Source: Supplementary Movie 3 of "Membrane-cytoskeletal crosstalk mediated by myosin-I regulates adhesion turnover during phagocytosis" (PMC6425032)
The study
The authors compare bone marrow-derived macrophages from wild-type mice and from mice lacking myosin 1e and myosin 1f (double knockout, dKO), and test what these two actin-based, membrane-binding motors do when macrophages take up antibody-coated targets.

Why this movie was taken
It is the example for traction force microscopy in a 2D "frustrated phagocytosis" assay, where a macrophage is dropped onto a flat, antibody-coated surface it cannot engulf. The surface is a soft polyacrylamide gel (shear modulus 1.5 kPa) coated with BSA and mouse anti-BSA antibody, with 40 nm fluorescent beads inside; bead displacement is used to calculate stress. Left: DIC image. Right: traction stress map of the same field, dark blue = 0 Pa to bright red = 200 Pa. The cell is probably dKO (the related figure panel is; the movie caption says only primary macrophage). Clock in min:s, from -06:00 to 23:20, about 20 s per frame; what time zero marks is not stated. Scale bar 10 µm.

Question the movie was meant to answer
Does a macrophage on an antibody-coated gel exert traction on it, and if so where, when and how strongly?

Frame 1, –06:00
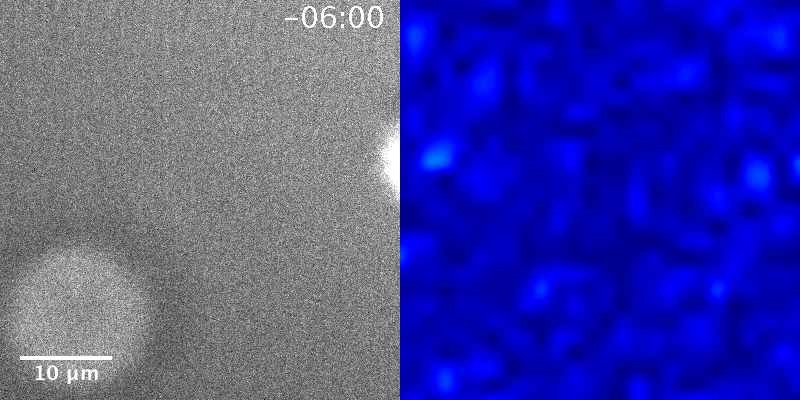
The system is a bone marrow-derived macrophage, probably lacking myosin 1e and 1f, and an IgG-coated gel that it will treat as a target too large to swallow. From other work, Fcγ receptors that bind clustered antibody signal through Src-family kinases and Syk to Rac, Cdc42 and Arp2/3, so branched actin pushes the membrane outward over the surface. The cell spreads as if building a phagocytic cup that can never close, and myosin II contraction and actin flow, coupled to the surface through receptors and integrins, can then pull on the gel. Myosin 1e and 1f tie membrane to cortical actin, so losing them could alter spreading or force transmission; this single cell can show where and when traction appears, but not what the motors contribute.

At present no cell is visibly engaged with the gel. The blurred round body, about 15 µm across, is probably a macrophage still suspended above the focal plane, and a second object is cut off at the field edge. The gel is essentially unloaded: its weak, scattered stress patches, mostly well below 100 Pa, do not outline either body and are best read as the bead-tracking noise floor against which any real pulling must be judged.

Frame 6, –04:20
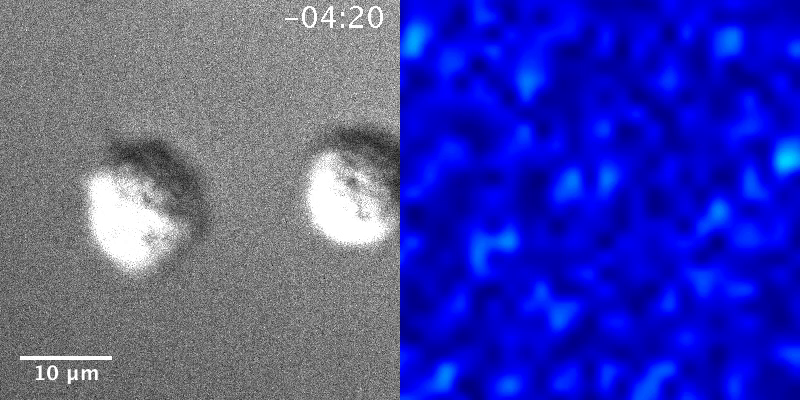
The macrophages are still arriving and have not yet anchored to the gel. The blurred body seen earlier was gone within 20 s, which supports the reading that it was suspended. A rounded cell then entered at the edge of the field, and a second appeared beside it by –04:40. In the latest 20 s both moved roughly 8–10 µm in nearly the same direction. That is far faster than macrophages typically crawl, and the shared heading points to passive drift with fluid as they settle.

Both cells remain round, about 13 µm across, with strong DIC shading and no thin lamella. Their interiors are better resolved, so they are probably near the gel. Fcγ receptors may brush the antibody, but any bonds have not stopped the cells or produced visible spreading.

Gel stress stays at the noise floor: even the brightest patch, by the edge cell, is isolated, and similar flickering patches occur on bare gel. No traction can yet be assigned to either cell.

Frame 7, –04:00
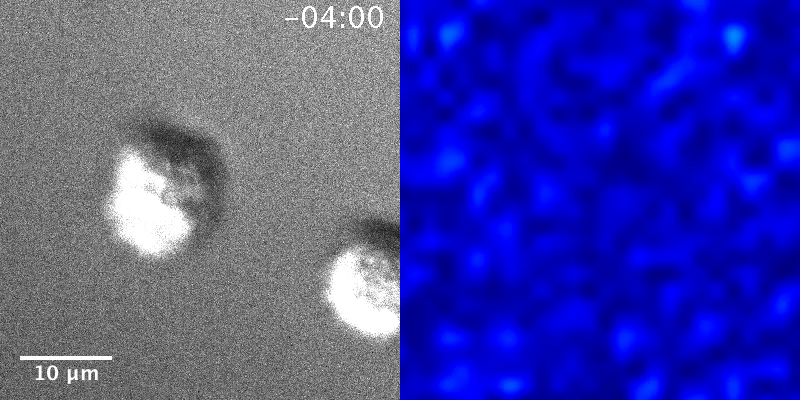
The two macrophages have begun to behave differently. The edge cell was carried about 10 µm in 20 s, still at a speed that only passive transport would explain, while its neighbour shifted only about 3 µm and in a diverging direction. The shared heading noted earlier has therefore not lasted, so a single uniform current no longer accounts for both cells.

The slower cell may sit closer to the gel, where fluid moves more slowly, or a few Fcγ receptor–IgG bonds may be starting to hold it. One interval cannot separate these, and slowing alone does not prove adhesion. Both cells stay rounded without a thin spreading margin, so no actin-driven spreading is evident.

The gel remains unloaded. The brighter patch beside the edge cell has faded, and one of the strongest remaining patches persists on bare gel away from both cells, which supports reading these patches as tracking noise. Any tether formed so far transmits no traction detectable above that noise.

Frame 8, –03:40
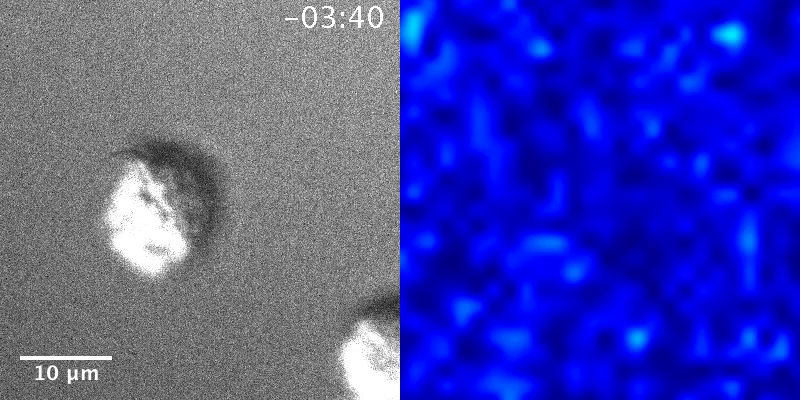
The central macrophage is probably settling onto the antibody-coated gel, while its neighbour is still being swept past. It moved only about 2 µm in 20 s, and the edge cell travelled about 8 µm, largely out of view. The two headings are again broadly similar, so the divergence noted at –04:00 may have been brief. A shared flow acting on cells at different heights, or on one cell lightly held by Fcγ receptor–IgG bonds, would explain both speeds. Slow movement over two intervals makes near-surface contact more plausible, but the continued slide argues against firm anchorage.

The central cell's interior and surface folds are sharper, consistent with it descending or turning. It remains round, with no lamella to indicate actin-driven spreading.

Weak stress patches lie under its margin, but stronger ones sit on bare gel, including one that persisted and brightened far from both cells. Persistence alone therefore cannot identify traction, and none is yet attributable to this cell.

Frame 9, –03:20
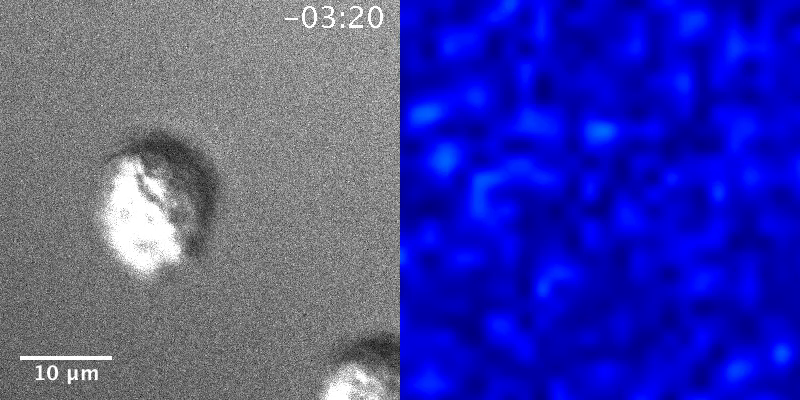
The central macrophage has almost stopped, which is what early capture by the antibody-coated gel would look like. It shifted only about 0.5–1 µm in 20 s, after about 2 µm in the previous interval, and its surface fold kept nearly the same orientation, so it is neither drifting much nor obviously rolling. The edge cell still slid about 4–5 µm, so some flow probably persists, but it slowed too. Weakening flow could therefore account for part of the central cell's arrest, alongside a growing number of Fcγ receptor–IgG bonds.

The central cell remains compact, with no thin lamella, so any receptor engagement has not yet produced visible actin-driven spreading.

The gel shows no clear load. A faint arc of stress lies near one side of the cell and small patches sit by its margin, but equally strong ones occur on bare gel. The distant patch that had persisted has now largely faded, as expected of noise. Recurrence at the cell margin would be needed to call this traction.

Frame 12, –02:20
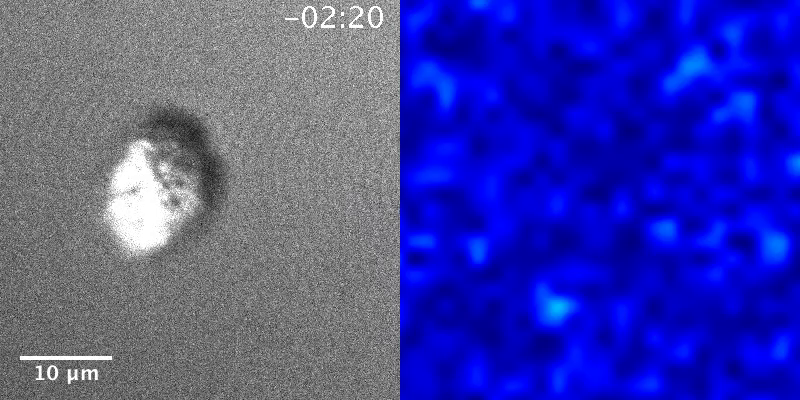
The central macrophage is lingering on the gel but is not firmly anchored. It wobbled by only about 1 µm for 40 s, then shifted roughly 2 µm in the final 20 s, so the arrest noted at –03:20 was not lasting capture. Meanwhile its neighbour kept sliding and left the field, moving about 4 µm in one interval while the central cell barely moved. The central cell's later shift ran roughly opposite to that exit direction. A few short-lived Fcγ receptor–IgG bonds that let the cell rock or pivot would fit, but changing flow could do the same.

Its surface fold has given way to small granular or ruffled detail, consistent with turning or a change in focus. The cell remains compact, with no lamella.

The faint stress arc did not recur, arguing against traction, and the gel beneath the cell is now quiet. The brightest patch lies about 5 µm beyond its margin. An even stronger one, about 70 Pa, flared at –03:00 on the distant bare gel, at the very spot that had brightened at –04:00 and –03:40, so noise can return to a fixed site and reach that level with no cell nearby.

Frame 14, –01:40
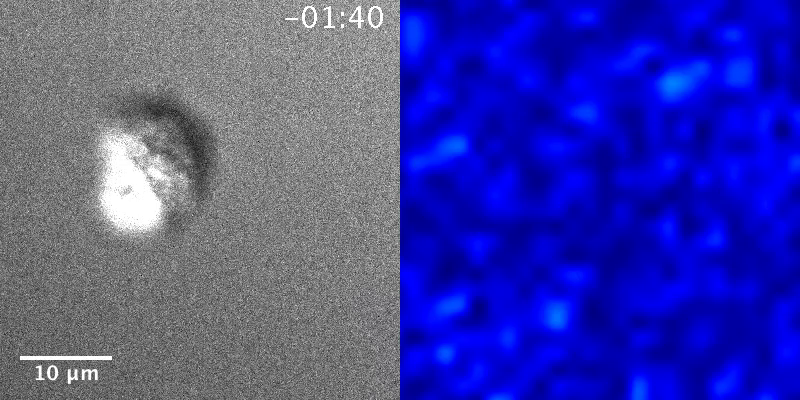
The macrophage is still only loosely held by the antibody-coated gel. It stayed almost still for 20 s, then slid about 2 µm in the next 20 s while its surface ridges and granular detail rearranged. Such stop-and-go motion would fit a few Fcγ receptor–IgG bonds forming and breaking so that the body pivots or rolls, but a non-adherent cell nudged by intermittent flow could look the same. It remains compact, with a blurred margin and no thin lamella, so receptor engagement, if any, has not yet triggered visible actin-driven spreading.

The gel bears no detectable load: it is quiet beneath the cell, and no stress accompanies the slide. The patch outside the margin vanished and then reappeared more weakly in nearly the same place, now about 8 µm from the cell, and another recurred on distant bare gel. Noise can therefore revisit the same sites, perhaps where bead tracking is poor. This tightens the earlier criterion: recurrence alone is not enough, and traction should also rise above background and follow the cell's outline.

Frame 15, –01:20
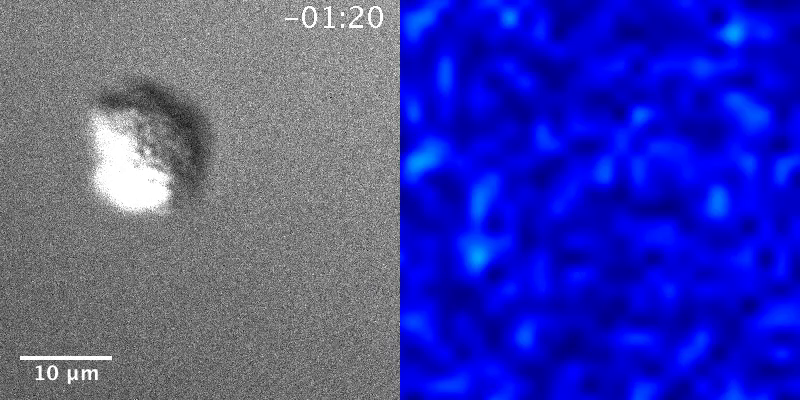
The macrophage is still not anchored to the antibody-coated gel: its body shifted another 1.5–2 µm in 20 s. What is new is its surface, which has become more angular, with short corners in place of the smoother, rounded outline and finer granular detail inside. The cell may be beginning to ruffle or push out small actin-based protrusions as Fcγ receptors meet IgG, but turning of an already folded cell, or its descent into focus, would give the same change. It covers no more gel than before and has no flat lamella, so spreading has not visibly begun.

The gel still shows no clear load. A patch appeared just outside the margin and a stronger one about 6 µm away, where a suspended cell without long processes could hardly pull. A similarly strong patch lies on distant bare gel, and the stress under the cell is weak and does not trace its outline, so noise remains the better reading.

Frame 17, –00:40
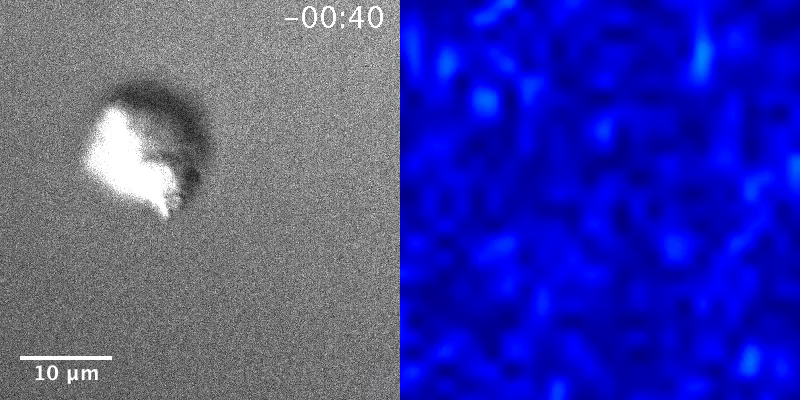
The macrophage is turning roughly on the spot, closer to capture by the antibody-coated gel but not yet spreading on it. Its body stayed within about 1 µm for 40 s, while the granular detail on its surface shifted by several micrometres from the middle of the cell toward one edge. Pivoting about a small contact, perhaps a few Fcγ receptor–IgG bonds, would explain this, as would an active ruffle travelling over the surface, or a loose cell rolling in weaker flow.

At that edge, a small corner sharpened into a pointed projection about 1–1.5 µm long. It may be an early actin-based protrusion probing the IgG, but an existing fold turned into profile would look the same. No flat lamella surrounds it.

The gel shows no clear load beneath the projection. The stronger patch outside the margin weakened and then faded, while the strongest ones now lie on bare gel, supporting the earlier noise reading.

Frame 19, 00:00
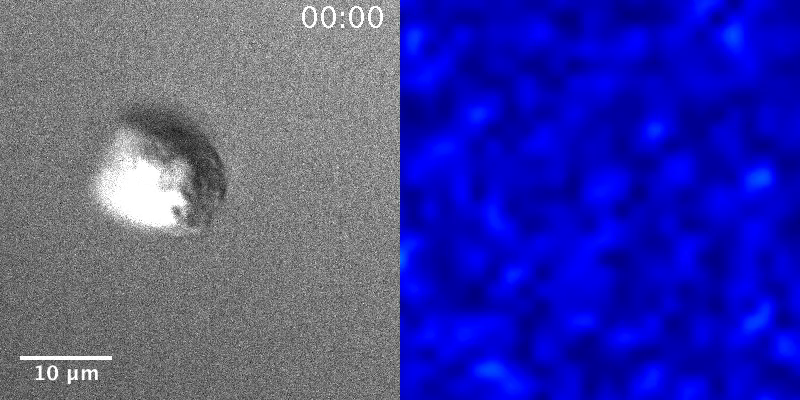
The macrophage still has only a loose hold on the antibody-coated gel. It stayed nearly in place for 20 s, then the whole body slid about 3 µm in the next 20 s. The pause at –00:40 was therefore not lasting capture.

In the first step, the pointed projection gave way to a faint, frayed fringe reaching about 1 µm farther out. The body then moved in roughly that direction and became rounder, with only a small granular corner left there. The macrophage may have ruffled, touched IgG and been drawn toward a weak Fcγ receptor contact, but rolling of a folded cell in residual flow would look the same; in other work, bone marrow macrophages simply rolled along a surface that lacked IgG (PMC4789268). It has not flattened or gained area, so zero on the clock brings no visible spreading.

No traction accompanied the slide. A cluster of stress patches flashed for one frame, mostly several micrometres outside the margin and away from the fringe, while a similar one appeared on bare gel. The gel beneath the cell is now quiet.

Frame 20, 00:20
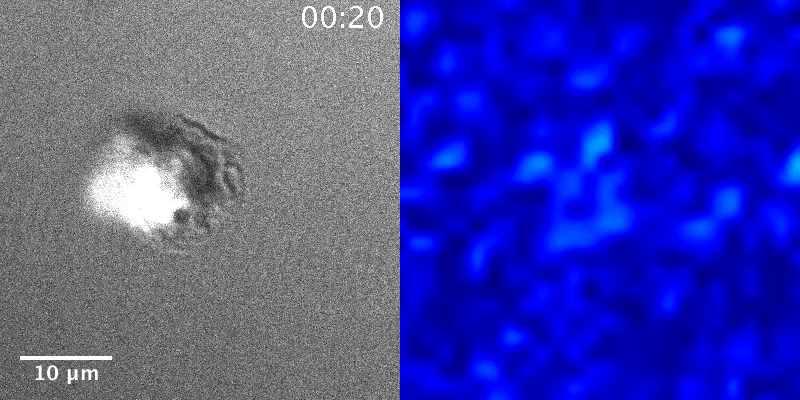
The macrophage now appears to be starting to spread on the antibody-coated gel. In 20 s, the side that carried the small granular corner pushed out a frill of thin, sharp, curved ridges, reaching about 2 µm beyond its former edge, while the opposite margin barely moved. The cell therefore widened rather than slid, which rolling or drift explains poorly. Fcγ receptors have probably bound enough IgG to drive local Arp2/3-dependent actin assembly, raising ruffles and the first lamella. The sharpness places this fringe near the focal plane, while the rest of the body stays rounded and blurred. Zero on the clock may thus mark contact, though that is a guess.

The first plausible traction appears with it: a partial ring of stress, roughly 50 Pa, beneath the ruffling side and mostly inside its outer edge, as inward pulling on new adhesions would produce. Yet bare gel also brightened, with equally strong or stronger patches, so this remains provisional until it recurs and follows the spreading margin.

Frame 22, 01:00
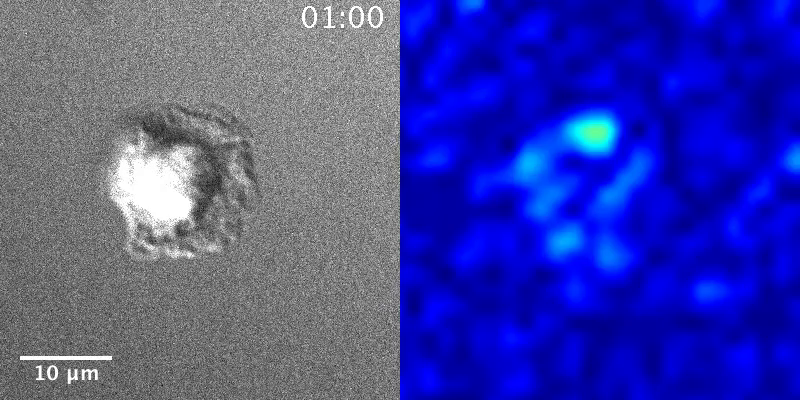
The macrophage has now engaged the antibody-coated gel and is pulling on it while it spreads. Over the first 20 s the cell barely shifted as the ruffled margin advanced slightly. In the next 20 s the rough, thin lamella pushed out about 1–1.5 µm more and also appeared along an adjacent side, while the blurred opposite edge drew in about 2 µm. The rounded body is probably being hauled over the new contact as Fcγ receptor signalling drives Arp2/3-dependent actin assembly around its rim.

The earlier provisional traction now looks real. The partial ring recurred as a clearer, broken ring about 10–12 µm across, lying mostly beneath the cell, while bare gel quietened. One site about 3 µm inside the ruffling edge strengthened in each frame, from roughly 55 to 75 to 100 Pa. Its peak now exceeds the earlier noise. Retrograde actin flow gripping adhesions, perhaps with myosin II contraction, would load the gel this way, although the map gives stress magnitude, not direction.

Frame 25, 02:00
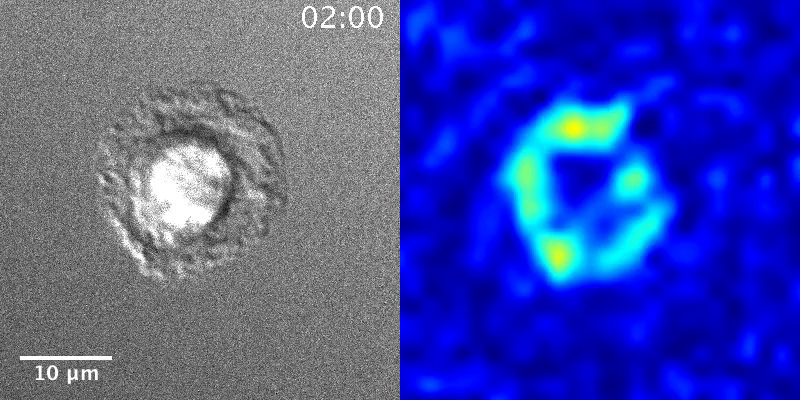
The macrophage has turned its one-sided contact into an all-round frustrated phagocytic cup. By 01:20 the thin, ruffled lamella had appeared on the formerly blurred side; by 01:40 it encircled the cell. Overall width grew from about 16–17 to 21 µm in one minute, leaving a compact, roughly central body about 10 µm across. Fcγ receptors are probably engaging fresh IgG around the rim, renewing actin assembly there.

Traction is now unmistakable because it meets both criteria: it stands well above background and follows the cell. The broken ring nearly closed within 20 s, before most of the widening, and its peak rose from about 100 to 125–130 Pa, then changed little. It stays uneven, with a gap on one side, and lies about 2.5–5 µm inside the edge around a quiet centre.

Protrusion therefore appears to lead while pulling occurs behind it, probably where retrograde actin flow, with or without myosin II, grips adhesions. At the strongest site, the margin advanced about 2 µm but the load barely moved outward, suggesting grip lags protrusion there.

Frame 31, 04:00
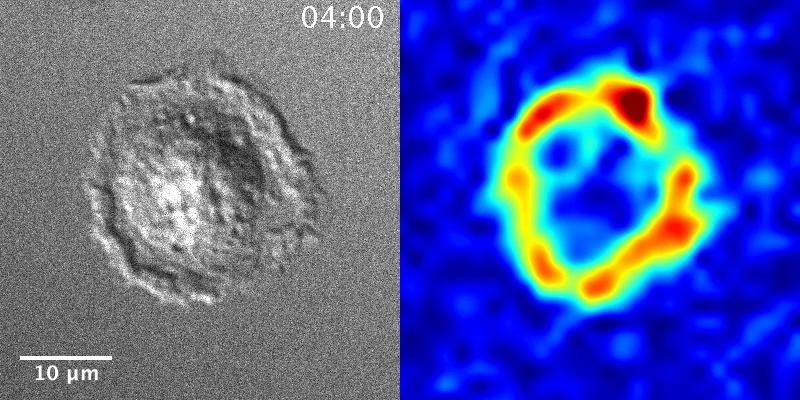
The macrophage is tightening its grip on the antibody-coated gel while still spreading. It widened fairly steadily from about 21 to 26 µm, with raised ruffles around the rim, and its domed body flattened into a lower, granular profile. Continuing Fcγ receptor–driven actin assembly probably advances the margin, while unfolding membrane and redistribution of the body supply the extra coverage.

Traction rose later and less evenly. The gap in the ring largely filled by 03:00; discrete sites then flared at 03:20, and most of the rim was strongly loaded by 04:00. The peak climbed from about 125–130 to at least 200 Pa, the top of the scale. One site brightened, weakened and partly recovered, so grip is probably renewed locally as adhesions engage and slip. Increasing myosin II contraction or more numerous adhesions could explain the rise.

The ring also expanded from roughly 14 to 18–20 µm, remaining about 2–4 µm inside the edge. The earlier lag was therefore temporary: pulling sites now follow the margin, leaving weaker stress centrally.

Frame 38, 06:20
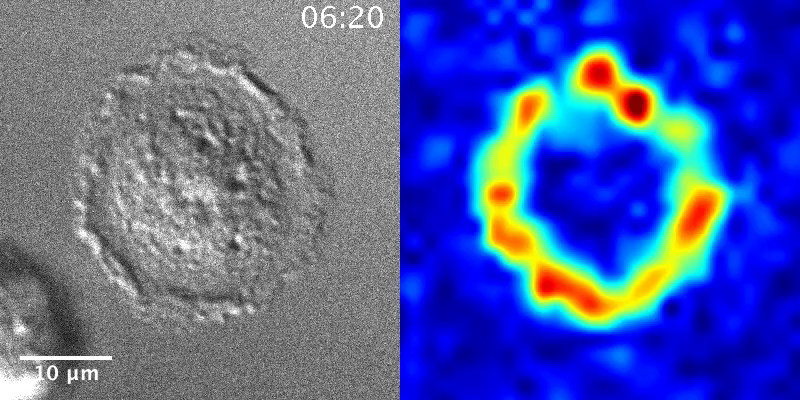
The macrophage is still spreading its frustrated cup, but it now concentrates its pull almost entirely at the rim. It widened from about 26 to 28–31 µm, slightly slower than before, as the body flattened and lost shading contrast. Actin assembly probably still advances the ruffled margin, with body volume redistributing beneath it.

The traction ring grew to about 22–25 µm, still 2–4 µm inside the edge, while central stress fell toward background. Peak load stopped climbing visibly: sites reached about 200 Pa (the scale's limit), dipped together around 05:00 and 06:00, then partly recovered. One strong site stayed almost fixed while another formed nearby and shifted outward by about 1.5 µm. The macrophage therefore probably moves its ring outward by adding new grips near the margin while some older ones persist, rather than dragging every adhesion along.

A rounded, unspread cell skirted the margin from 04:40, paused beside it between 05:40 and 06:00, then slid about 13 µm in 20 s and is now leaving the field uncaptured. The ring beside it thinned to about 75–80 Pa in places but recovered by 06:20, so traction is the spread cell's own.

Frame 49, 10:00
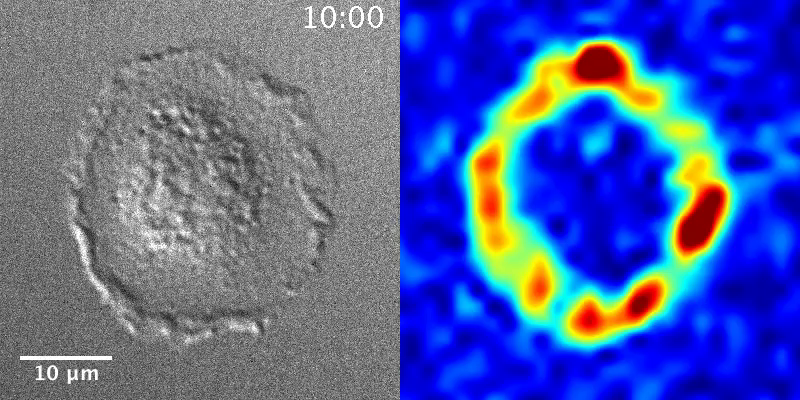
The macrophage has almost reached its spreading limit but still pulls strongly on the gel. In 3 min 40 s it widened only about 1 µm, to 29–32 µm, while its granular, organelle-rich body drew away from parts of the rim, leaving a broader, smooth lamella with ruffles still reshaping at its edge. Actin assembly probably continues but is now nearly balanced by retrograde flow, membrane tension or limited spare membrane; the movie cannot separate these.

The traction ring grew slightly, to about 23–28 µm, staying roughly 2–3.5 µm inside the edge around a quiet centre. Much of the ring weakened together at 07:00 and 08:00 and recovered in between, suggesting cell-wide swings in contractility, though focus-related tracking error could contribute. Local grip also varied: one elongated site kept its place, dipped, then rose past the 200 Pa limit, and a weak stretch beside it filled in by 09:20, while strong sites on the opposite flank subsided. Persistent adhesions are probably being reloaded as load shifts around the rim, so strong pulling does not require rapid spreading.

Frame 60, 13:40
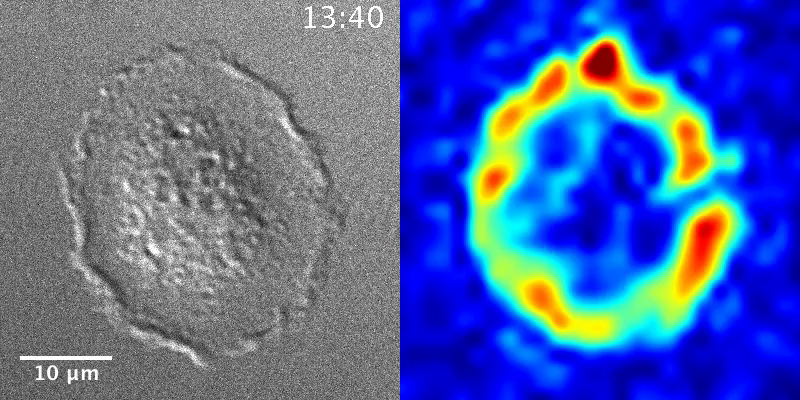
The macrophage is still spreading slowly while its pull moves around an otherwise stable ring. It widened from about 29–32 to 31–35 µm, so calling it almost at its limit was premature. Most of the gain came from one flank, where the ruffled margin crept out about 2–3 µm, probably by continuing actin assembly. There, two strong grips subsided and the ring barely moved, so its distance behind the edge grew from about 2.5 to 4 µm. The margin can therefore advance locally as traction weakens.

Load dropped around most of the ring at 11:20 and recovered unevenly, another sign of fluctuating contractility, with focus error still possible. The strongest site nevertheless kept its place and returned to the 200 Pa limit. Next to the elongated site, a stretch of ring stayed weak until about 13:00, then regained strong stress by 13:40, leaving only a narrow gap. Adhesions there probably released and were re-formed or reloaded.

Faint stress beneath the body, near noise level, may mark inner pulling but remains provisional.

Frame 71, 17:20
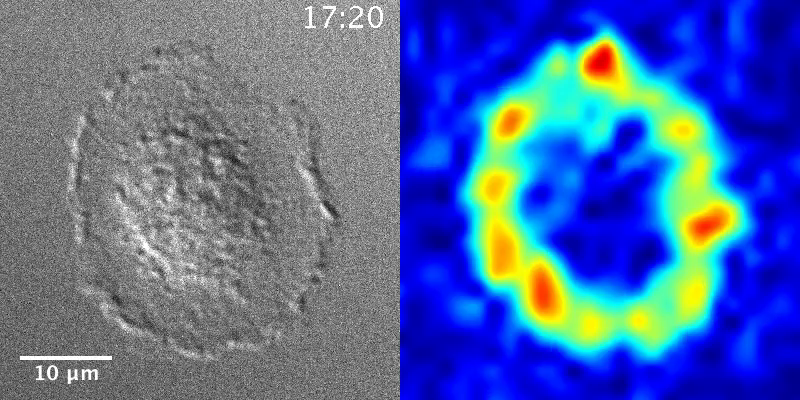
The macrophage has stopped gaining ground and begins to lose a little: its overall span holds at about 29–34 µm, but between its top and its right flank the sharp ruffle fades from 16:20 and the visible margin draws in about 2 µm by 17:20, leaving a shallow notch. Stress just inside that stretch fell over the same period, from nearly 200 to about 120 Pa, so adhesions there probably let go, although a lamella too thin to resolve could remain. Ruffles sharpen elsewhere, so actin assembly probably continues while retrograde flow and membrane tension cancel its advance.

The ring keeps its size, about 23–29 µm, while load is continually redistributed within it. The gap beside the elongated site closed by 14:00 but weakened again until 15:40, and the elongated site itself fell from the 200 Pa limit to about 130 Pa before a strong grip returned nearby on that flank by 16:40. Another weak stretch, near 60 Pa, opened at the bottom of the cell at 15:20 and filled by 17:00. The strongest site, at the top, broadened into neighbouring grips near 200 Pa, then narrowed to one beside the notch. Adhesions probably slip, re-form or are reloaded locally, since distant sites do not change in step.

The faint stress beneath the body shifted and largely vanished between frames, so it looks more like noise than inner pulling.

